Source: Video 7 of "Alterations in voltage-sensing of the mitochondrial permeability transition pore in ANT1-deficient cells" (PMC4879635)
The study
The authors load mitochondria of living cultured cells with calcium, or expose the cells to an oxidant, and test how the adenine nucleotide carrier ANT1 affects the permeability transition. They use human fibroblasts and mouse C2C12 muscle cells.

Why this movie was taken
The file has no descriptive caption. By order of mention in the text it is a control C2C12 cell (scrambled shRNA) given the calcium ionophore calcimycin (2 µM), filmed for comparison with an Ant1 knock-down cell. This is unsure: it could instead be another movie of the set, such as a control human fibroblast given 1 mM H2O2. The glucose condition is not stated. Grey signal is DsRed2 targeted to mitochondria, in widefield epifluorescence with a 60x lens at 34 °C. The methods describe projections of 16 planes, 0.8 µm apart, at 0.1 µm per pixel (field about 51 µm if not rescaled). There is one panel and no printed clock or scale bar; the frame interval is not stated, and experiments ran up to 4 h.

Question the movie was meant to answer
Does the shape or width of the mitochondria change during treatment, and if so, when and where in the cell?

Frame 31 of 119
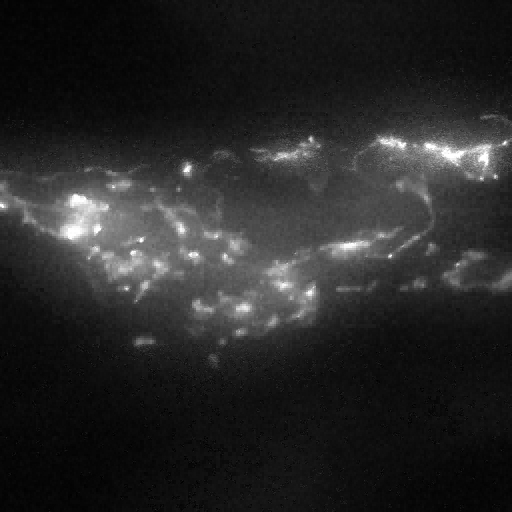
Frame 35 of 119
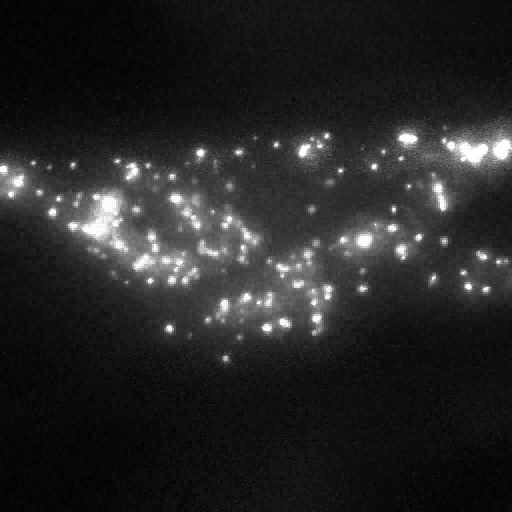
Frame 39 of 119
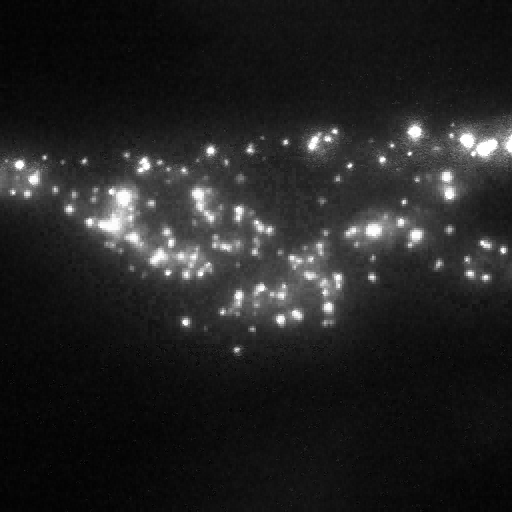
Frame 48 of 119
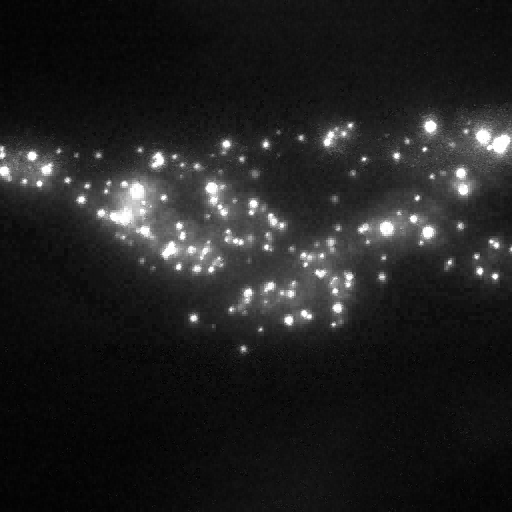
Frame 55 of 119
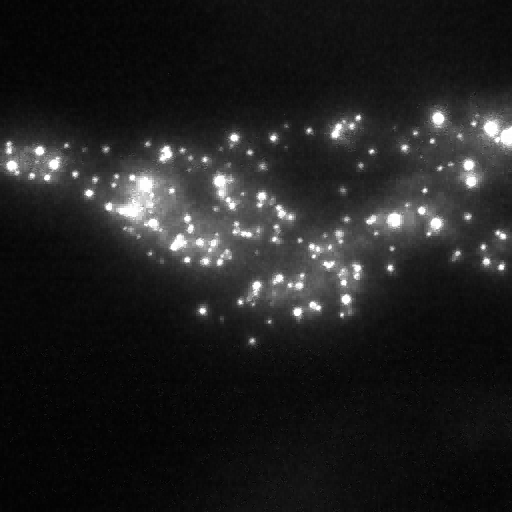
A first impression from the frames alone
Two regional outcomes: few large spheres from long threads, many small beads elsewhere. In the frames, the long threads below the oval and the bright array at the far upper edge give way to a few large bright spheres. The crowded end and lower cell give many small spheres in rows, including a straight column at the lower group's far side. Inference: long, possibly fused threads may retract their whole matrix into one body, while others pearl or divide. A rounding tube widens without gaining volume, so large spheres need not be swollen. Brightness saturation may exaggerate the contrast.

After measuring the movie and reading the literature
Mitochondrial threads round into beads of mixed size
When mitochondria in this one cell suddenly change from threads to balls, every region gets both large and small balls, and although the brightest balls are commoner where bright long threads had been, long threads mostly broke into several balls rather than one.

The mitochondria of this cell stay thread-like for about 31 frames and then round up almost at once. Most of the change falls in frames 32-34, and by about frame 40 only balls remain. The first reader saw two outcomes: long threads becoming a few large balls, and crowded areas many small ones.

Part of that is right. The thread pair and the bright upper array hold more than their share of the brightest balls: 7 of 27 against 5 of 102 in the lower group and crowded end at frame 45. The regions were chosen after the large balls were seen, the balls are clipped, and the upper array was already very bright, so this may be an exaggerated brightness difference. The straight column of about five beads is real.

Two separate outcomes are not supported. Median diameters are 5.4 pixels (threads), 5.4 (upper), 6.1 (lower) and 5.6 (crowded end), with no significant difference at frames 40, 45 or 50. The share of large balls leans the reader's way each time but not significantly. The thread region yields 16 objects, ten of them small, and the crowded end has 12 large balls.

Whole-thread retraction also fails as a rule. The curved thread leaves large balls near its ends and small beads between. Bead signal has a weak link to parent length (rho 0.14-0.33), which disappears when local signal is held constant. The link to local signal is stronger here but marginal in s2 and absent in s3 and s4, so it is only a hint. What sets ball size, and whether the matrix swells, is untested.

Four of five other movies opened show the thread-to-ball change, and three of three measured show a spread of sizes. In s4, by eye, large balls form in the crowded body as well as on the process.

The identity given for the movie is probably wrong. The cell is the one printed in Fig. 5A-B, a human fibroblast given hydrogen peroxide; the C2C12 cell of Fig. 6B is in file s6. Fig. 5B already displays the mixed balls, and the authors call the change abrupt and, elsewhere, thread-to-ball.

Fission-free rounding after an uncoupler and spherical mitochondria after peroxide are published. This is an ordinary, already displayed transition; only the regional count is added, in one cell.

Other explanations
1. First reader's view: long threads retract whole into one body, others pearl or divide. For: brightest balls enriched there (7 of 27 against 5 of 102) and a weak length link before correction. Against: the thread region gives 16 objects, 10 small; no length link once local signal is held constant. About 10% as a general rule. Short isolated rods below the cell do each become one ball.
2. Saturation and bloom exaggerate already bright mitochondria. For: all the largest balls are clipped, clipped pixels rise 12-fold, and the upper array was the brightest area beforehand. Against: large and small balls are distinct at frames 38-45 and in the printed panel. Contributor, about 60%; sole cause, about 10%.
3. Some large balls are clusters or overlapping threads in projection. For: cluster-like fits, dense upper array. About 40% for some of them; not tested.
4. Fission in some regions, physical rounding in others. Untested; no label, and no timing difference seen. Below 10%.
5. Illumination-induced pearling. Published in fibroblasts with restricted fission (abstract only). No untreated movie, so untested. About 10%.

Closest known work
Nearest: PMC4879635 (source, opened): same cell in Fig. 5A-B and the thread-to-ball change. Left as new: only a count of ball sizes by region in this one cell, which does not establish a rule.
PMC5762872 (passages read): after CCCP, tubular mitochondria shorten into globular forms without fission or fusion; short ones quickly become spheroids, long ones keep tubular parts and shorten gradually. Same: rounding that depends on length. Differs: uncoupler, minutes, electron microscopy; here the long threads mostly give several balls.
PMC5320486 (abstract and introduction passages only): H2O2 gives spherical, Drp1-dependent 'mitospheres' in neuroglioma cells and neurons. Same oxidant and end shape; different cells.
PMC13627768 (passages read): review; morphology alone cannot separate pearling, fragmentation and swelling.
PMC11853634 (not opened): phototoxic pearl-necklace mitochondria in fibroblasts.

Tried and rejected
Results against my reading, kept: enrichment of clipped balls in the thread and upper regions (7 of 27 against 5 of 102) and a weak raw length link (rho 0.14-0.33); top-three beads' share of signal at frame 45 is 0.57 threads, 0.66 upper, 0.28 lower, 0.19 crowd, though this depends on bead number (14, 14, 32, 62). The local-signal link failed in s3 and s4.
Rejected as unusable: Gaussian fits in crowded areas, which spread over clusters; thread-ROI signal as a swelling test, which rose from 306,228 (frame 32) to 431,764 (45) while background fell, with clipping and movement; whole-frame sharpness, dominated by glare and jumps in s6 and s7. Swelling rate after the event was not attempted because clipping grows throughout. A numerical match to Fig. 5 was not possible, as the figure files are not in the sandbox; the match is by eye. All 40 calls are used, so no further test could be run.

